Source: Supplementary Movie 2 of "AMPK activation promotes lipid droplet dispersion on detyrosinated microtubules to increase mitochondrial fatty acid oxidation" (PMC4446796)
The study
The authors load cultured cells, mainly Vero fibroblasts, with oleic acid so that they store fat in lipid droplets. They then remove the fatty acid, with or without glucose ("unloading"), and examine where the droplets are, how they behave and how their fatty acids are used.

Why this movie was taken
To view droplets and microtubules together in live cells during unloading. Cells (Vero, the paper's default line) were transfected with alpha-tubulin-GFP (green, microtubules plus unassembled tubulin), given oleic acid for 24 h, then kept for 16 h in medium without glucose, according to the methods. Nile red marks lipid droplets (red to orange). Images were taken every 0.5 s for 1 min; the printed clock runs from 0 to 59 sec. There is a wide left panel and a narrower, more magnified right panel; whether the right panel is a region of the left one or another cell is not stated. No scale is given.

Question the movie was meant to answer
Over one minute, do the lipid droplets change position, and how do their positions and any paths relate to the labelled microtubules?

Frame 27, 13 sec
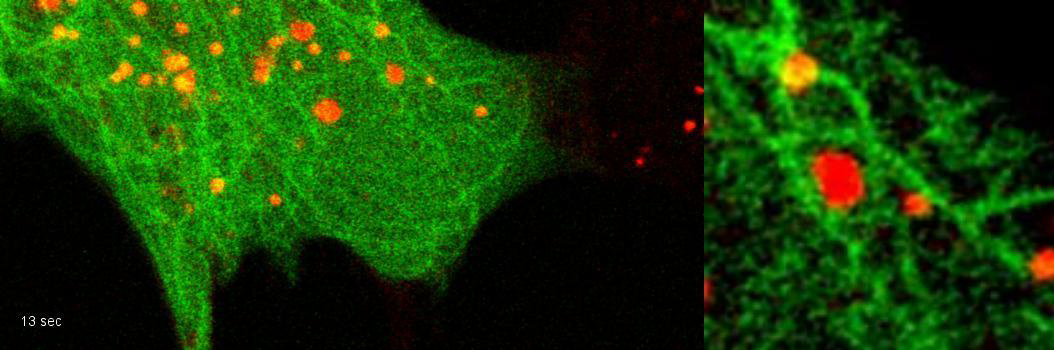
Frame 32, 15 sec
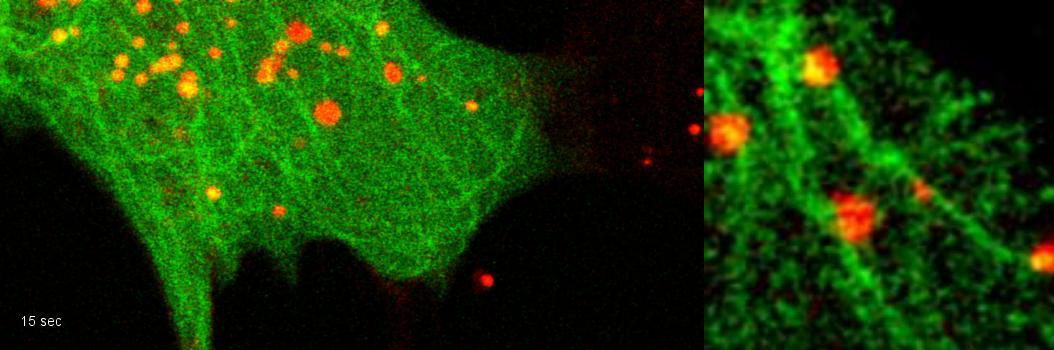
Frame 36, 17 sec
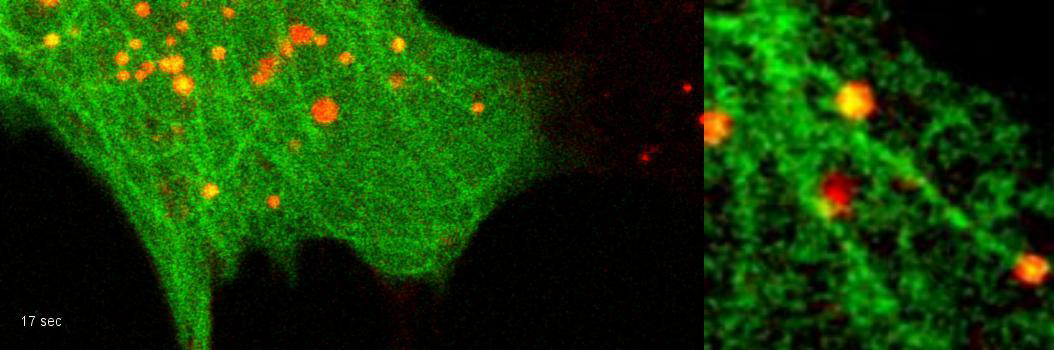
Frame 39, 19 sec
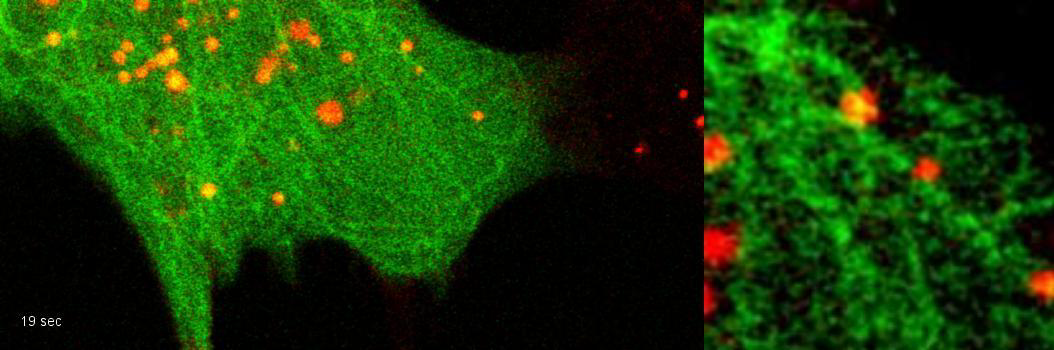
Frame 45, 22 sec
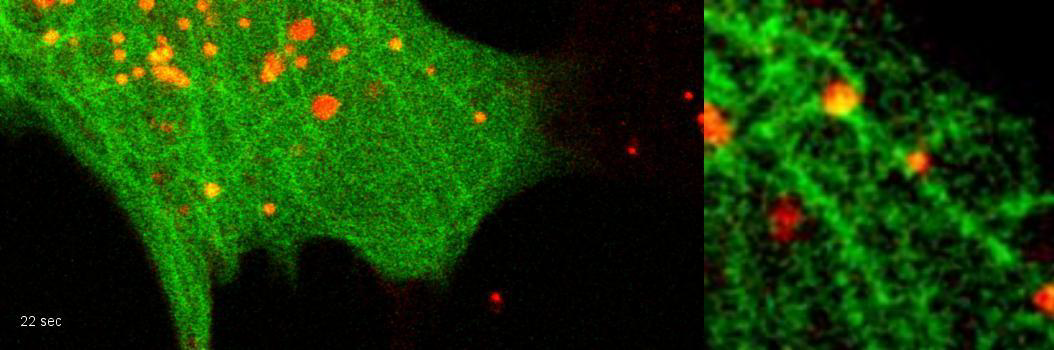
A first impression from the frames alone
The large droplet's first jump may be a release in depth, or a docked pair coming apart. Seen: until frame 31 the droplet is broad, saturated and almost stationary. At frame 32, as it first jumps, its Nile red area is clearly smaller and less saturated. By frames 34-36 it is smaller again, and at frame 38 it is a smear. It never regains its first size or brightness, although Nile red partly recovers. The margin droplet and the deep largest droplet do not dim with it, so a general focus shift is unlikely. In several early frames the body is elongated and two-toned, with an orange side and a red side. Inference: the jump may include a step in depth off a holding site. Alternatively, the 'large droplet' was two stacked or docked droplets that separated just before the run. Either would change the reading of a simple motor run and of one droplet followed throughout. Fat loss this fast is implausible.

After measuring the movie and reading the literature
A fat droplet dims as it jumps
In one event in one cell, a large fat droplet became dimmer and smaller-looking as it jumped sideways while a neighbouring droplet did not; a shift out of the thin imaged slice explains this best, but depth was never measured.

What cannot be tested comes first. This is one event, in one droplet, in one cell; depth was not recorded; the display is clipped before the jump; and my detector for similar events missed the known one, so recurrence in the other movies is open.

The observation itself holds. The large droplet sits at its first site until frame 31. At frame 32 it moves about 47 enlarged pixels in half a second, and its integrated Nile red falls from 587 to 434, then to 176 by frame 38; its half-maximum area drops from about 2,300 to under 1,000 pixels. Clipping makes the true loss larger. The one neighbour that could be measured cleanly, the medium droplet, keeps its signal over these frames, with only a brief small dip in its own fast step. A whole-field focus change, bleaching or simple motion blur therefore does not explain the event.

A shift in depth is the best explanation, at about 60%. The droplet fades over three seconds, had brightened over the fifteen seconds before, stays dim when it comes back near its first site, and later halves in brightness within one frame almost without lateral movement. Its edge is also broader just after the jump. Three measurements weigh against this or weaken it. Clipping sharpens the early edge, and some later dim frames are just as sharp. The tubulin-poor hole stays as deep when the red signal halves, although that place is partly empty of tubulin anyway. And the droplet after the jump resembles one medium droplet in signal and size, as a lost partner would predict.

The pair reading stays possible at about 18%. The body was elongated with a wandering axis. But nothing remains at the old site by frame 33, and no comparable second body appears nearby; the partner would have to vanish in the same half second. Two-body fits also win on the control droplet and decide nothing. A holding site or a release from one is not shown.

The two panels are one recording, offset by a frame. The paper uses this movie only to say that droplets move on microtubules, and Figs 2 and 4 do not show the event. Axial movement of cargo on microtubules is already described for vesicles. What remains is an ordinary example and a caution: brightness and apparent size in single-section movies should not be read as fat content or droplet number.

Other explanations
1. Docked or stacked pair coming apart: about 18%. For: elongated body; post-jump brightness and area near those of the single medium droplet. Against: no second body of comparable brightness stays behind or appears nearby in f32-38, so the partner would have to leave the section in the same 0.5 s; fading continues for 3 s. Two-circle fits beat one circle, but also for the medium control (BIC change -177 at f46), so they cannot identify a pair. The tubulin-poor hole is no smaller after the jump (half-depth radius roughly 24 then 27 px), mildly against a lost partner but confounded by the gap already there.
2. Elongated body or intact doublet rotating its long axis into depth: about 10%. For: wandering axis. Against: rotation alone should not halve the peak.
3. Identity exchange (one droplet leaves, another enters): about 6%. No faint candidate seen near the landing point before f32 (by eye).
4. Scan-motion blur alone: under 5%. It may add at f32 and f38, but the medium droplet's fast step is barely dimmed and the large one stays dim when slow.
5. Global focus change or bleaching: contradicted by the medium droplet and by brightness recovering. Fat loss: implausible at this speed (established knowledge).

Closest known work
Nearest opened: PMC9035719 (passages), 3D tracking of endocytic cargos; it states that axial motions help vesicles pass obstacles or cross microtubule intersections (citing earlier work) and that directed motion is mainly lateral. Same: cargo moving in depth on microtubules. Differs: real 3D tracking of vesicles; here one lipid droplet, depth only inferred. Also opened: PMC5380971 (passages), dissociation of adjacent lipid droplets with acto-myosin; nearest to the pair reading, but no separation is seen here. Not opened: PMC5482975 (abstract opening), 3D vesicle motion along microtubules round obstacles, with large vesicles pausing - probably the closest of all; PMC4976208 (abstract), droplets in an optical trap; PMC9527339 (abstract), review. Left as new: at most one lipid-droplet example, without a depth measurement.

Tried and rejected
Two-circle, ellipse and circle fits: not discriminating, the control also prefers two circles. Tubulin-poor hole as an unclipped size gauge: ambiguous. Automated loss detector across movies: failed on the known event. Left panel as an independent, less clipped view: same recording, clipped before the jump; aperture sums fell from 70-76 to 37-54 by f37. Automatic track of the deepest largest droplet: no result.

